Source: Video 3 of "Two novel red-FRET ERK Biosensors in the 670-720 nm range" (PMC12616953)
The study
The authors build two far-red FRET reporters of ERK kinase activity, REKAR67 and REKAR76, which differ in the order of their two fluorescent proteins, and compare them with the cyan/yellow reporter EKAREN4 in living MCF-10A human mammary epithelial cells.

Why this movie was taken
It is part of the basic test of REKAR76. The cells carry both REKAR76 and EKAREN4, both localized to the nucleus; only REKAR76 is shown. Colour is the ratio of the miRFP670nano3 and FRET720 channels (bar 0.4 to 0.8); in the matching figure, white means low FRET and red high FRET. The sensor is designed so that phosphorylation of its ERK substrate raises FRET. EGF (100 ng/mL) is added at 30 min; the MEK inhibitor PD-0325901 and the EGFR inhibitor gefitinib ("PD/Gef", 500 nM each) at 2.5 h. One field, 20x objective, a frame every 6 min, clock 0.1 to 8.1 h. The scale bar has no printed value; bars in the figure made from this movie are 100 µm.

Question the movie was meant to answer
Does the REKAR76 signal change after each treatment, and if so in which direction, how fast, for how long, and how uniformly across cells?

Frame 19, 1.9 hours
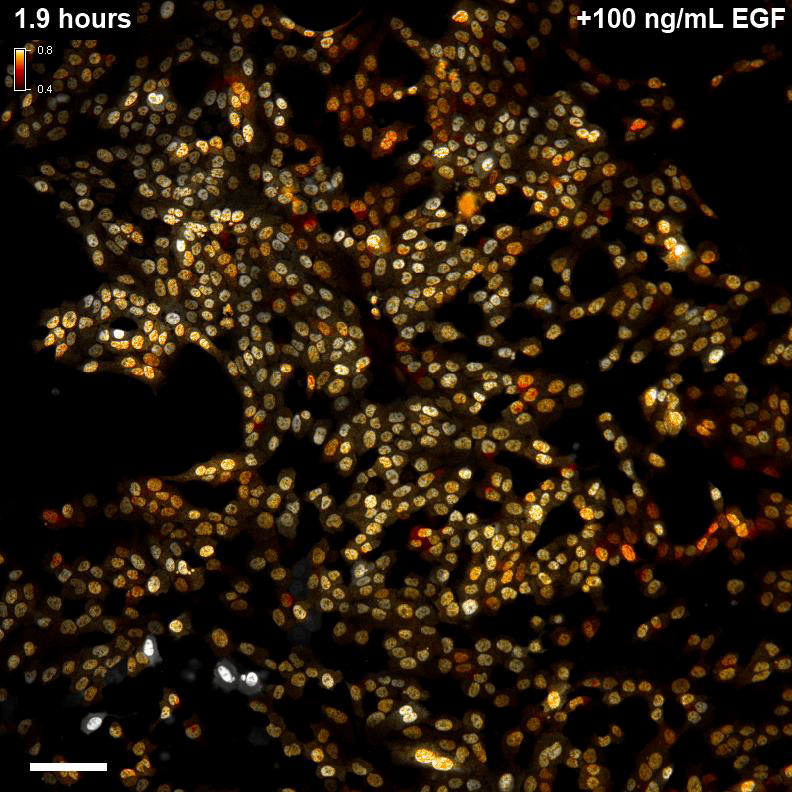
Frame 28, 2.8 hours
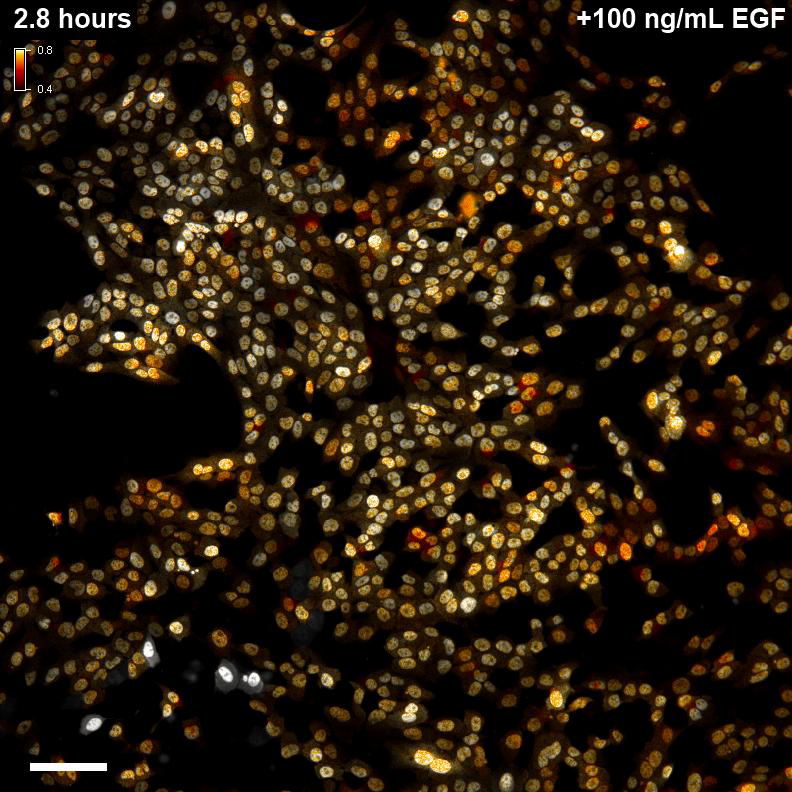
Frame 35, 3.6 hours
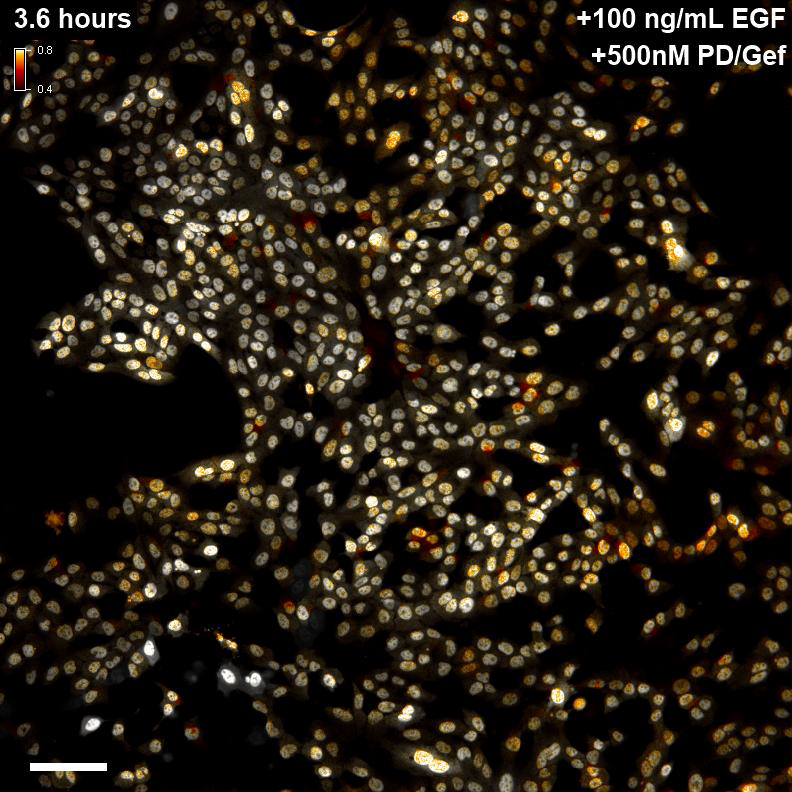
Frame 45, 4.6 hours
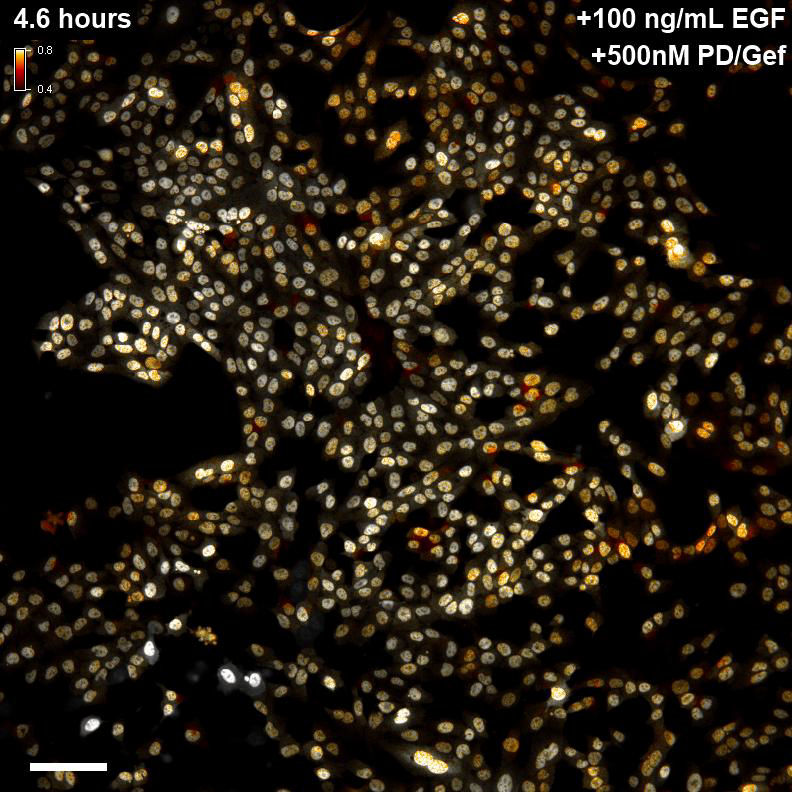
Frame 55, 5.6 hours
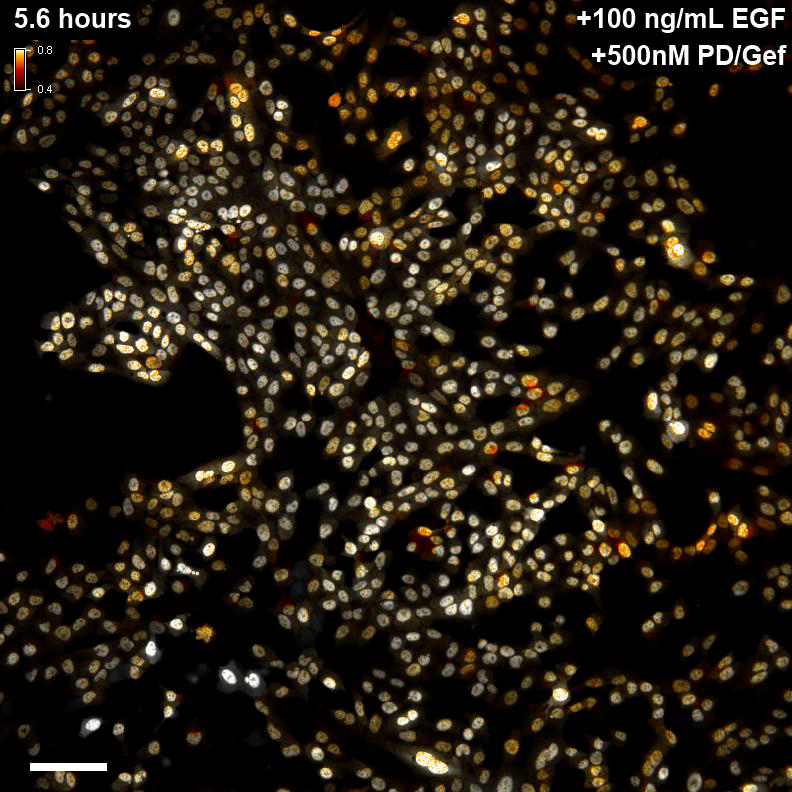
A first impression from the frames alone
REKAR76 may shift in opposite directions in mitotic cells with and without MEK/EGFR blockade. Seen: the cell dividing at 1.4 h reads at the low-FRET end while its EGF-treated neighbours are raised. The cell that loses its nuclear outline at about 6.0 h and splits at 6.6 h reads at higher FRET than most inhibited neighbours from about 6.2 h to 7.1 h. Another cell dividing nearby at 6.0-6.3 h shows no such clear rise. Established: CDK1 is a proline-directed kinase like ERK, and EKAR-type sensors have been reported to respond to it in mitosis. Inference: with ERK blocked, a mitotic rise could be CDK1 acting on the sensor. The low value at 1.4 h could come from mitotic suppression of ERK, or from brightness and geometry when the cell rounds. Few cells, so tentative.

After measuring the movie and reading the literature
ERK sensors follow a set rhythm through mitosis
In all 13 divisions followed with the ERK pathway blocked, an established ERK sensor rose before the chromosomes separated and fell as they did; the new far-red sensor showed at most a faint version, and the reported opposite shifts in it could not be confirmed.

The claim was that the far-red sensor REKAR76 shifts in opposite directions in mitosis, down after EGF and up with MEK and EGFR blocked. For REKAR76 itself this is not established. The EGF side is one division, clipped on 54-87% of its pixels in the white phase. The blocked side is a shift of 0.008, inside the spread of interphase nuclei.

The companion EKAREN4 movie of the same cells is clearer. The EGF cell responds like its neighbours, then loses FRET as it rounds, reaches the floor at anaphase, and its daughters climb above their neighbours. The reader's inhibited cell rises a little while round, returns to the floor at the split, and then rises far more, from 0.92 to about 0.71, for some 40 minutes before settling.

Across measured divisions this order repeats. With inhibitors, 13 of 13 have more FRET in prometaphase than at anaphase (mean 0.065, against about 0.30 for EGF), and 12 of 13 rise again afterwards. In EGF, 4 of 4 are below their neighbours' FRET in prometaphase and above it 24-48 min after the split. Prometaphase levels are similar in all treatments. One trajectory, seen against different neighbours, therefore gives an apparent reversal. Divisions were picked by eye, from one field per line.

In REKAR76 the prometaphase shift averages 0.011: positive in 7 of 7 measurable cells, but beyond the interphase range in only 3. A dim eighth went the other way, one cell stayed below its neighbours' FRET, and one dividing before EGF showed no rise. Phosphorylation-dead REKAR76-T/A averages -0.003 in seven divisions (p=0.001; p=0.017 for inhibited cells only; windows post hoc). This favours phosphorylation, weakly. The second rise in REKAR76 cannot be told from T/A.

The cause is untested. CDK1 acting on the sensor while ERK is switched down would fit prometaphase; it fits the rise after the split poorly, since CDK1 should then be falling. Residual ERK, another kinase, or crowding in small new nuclei remain possible. A CDK1 inhibitor, a dead EKAREN4 and raw channels are needed.

The paper calls EKAREN4 nearly free of CDK response and shows no division-aligned trace in Figs 1-3 or Supplementary Fig. 1. Mitotic loss and return of ERK activity, and CDK1 crosstalk, are known (PMC7615346); the original EKAREN4 paper could not be read. I rate this a new case of a known kind: a caution that EKAREN4 in particular should not be read as ERK alone around division.

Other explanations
1. Brightness, clipping, rounding. EKAREN4 pattern about 25%; REKAR76 shift about 40%. For: clipping in the EGF cell, in cell 74 (60%) and partly in the reader's cell (16-54% at frames 58-61). Against: equally bright T/A mitoses do not show the shift; EKAREN4 unclipped in the reader's cell. A CFP/YFP-specific optical effect or mixing with cytoplasm is not excluded.
2. Real opposite responses of REKAR76: under 5%, and untestable here (0 unclipped EGF divisions).
3. Residual ERK under 500 nM PD/Gef: about 10% for prometaphase, about 40% for the second rise. Three cells reach 0.70-0.75 (74, 90, reader's cell), near the EGF level, but interphase neighbours stay at baseline.
4. Second rise from sensor crowding or re-import in small new nuclei: about 25%. For: T/A late change is similar in size to REKAR76.
5. Dying cell: not for the EGF cell; its daughters re-form nuclei.

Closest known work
Nearest opened: PMC7615346 (passages). Zebrafish/Drosophila Erk-KTR has a CDK1 off-target signal; with the corrected reporter Erk activity is lost just before mitosis and returns in daughters after 5-45 min. Same: mitotic loss, restart, CDK1 crosstalk. Left as new: the sequence in EKAREN4, a sensor described as nearly CDK-free, in MCF-10A with MEK and EGFR blocked, including the second rise, which I did not see described in the passages read.
PMC12616953 (source, passages). PMC12706509 (passages, a check: keyword search hit only its reference list). Ponsioen et al. 2021, the EKAREN4 paper and the most relevant prior, was not found in the searchable set and not read; it may show a residual mitotic signal. PMC6706241: search opening only.

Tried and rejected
The automatic splitting detector was mostly wrong (98 and 80 candidate sites), so divisions were chosen by eye from montages; selection was not blind and missed the reader's cell until a check. Six of the 12 earlier PD/Gef cells had too little REKAR76 to use (including cell 61, which went the other way). Displayed ratios are near the white ceiling and compressed, so magnitudes are approximate. No clean divisions in REKAR67 or its T/A. Checks returned no output; a check did nothing useful.

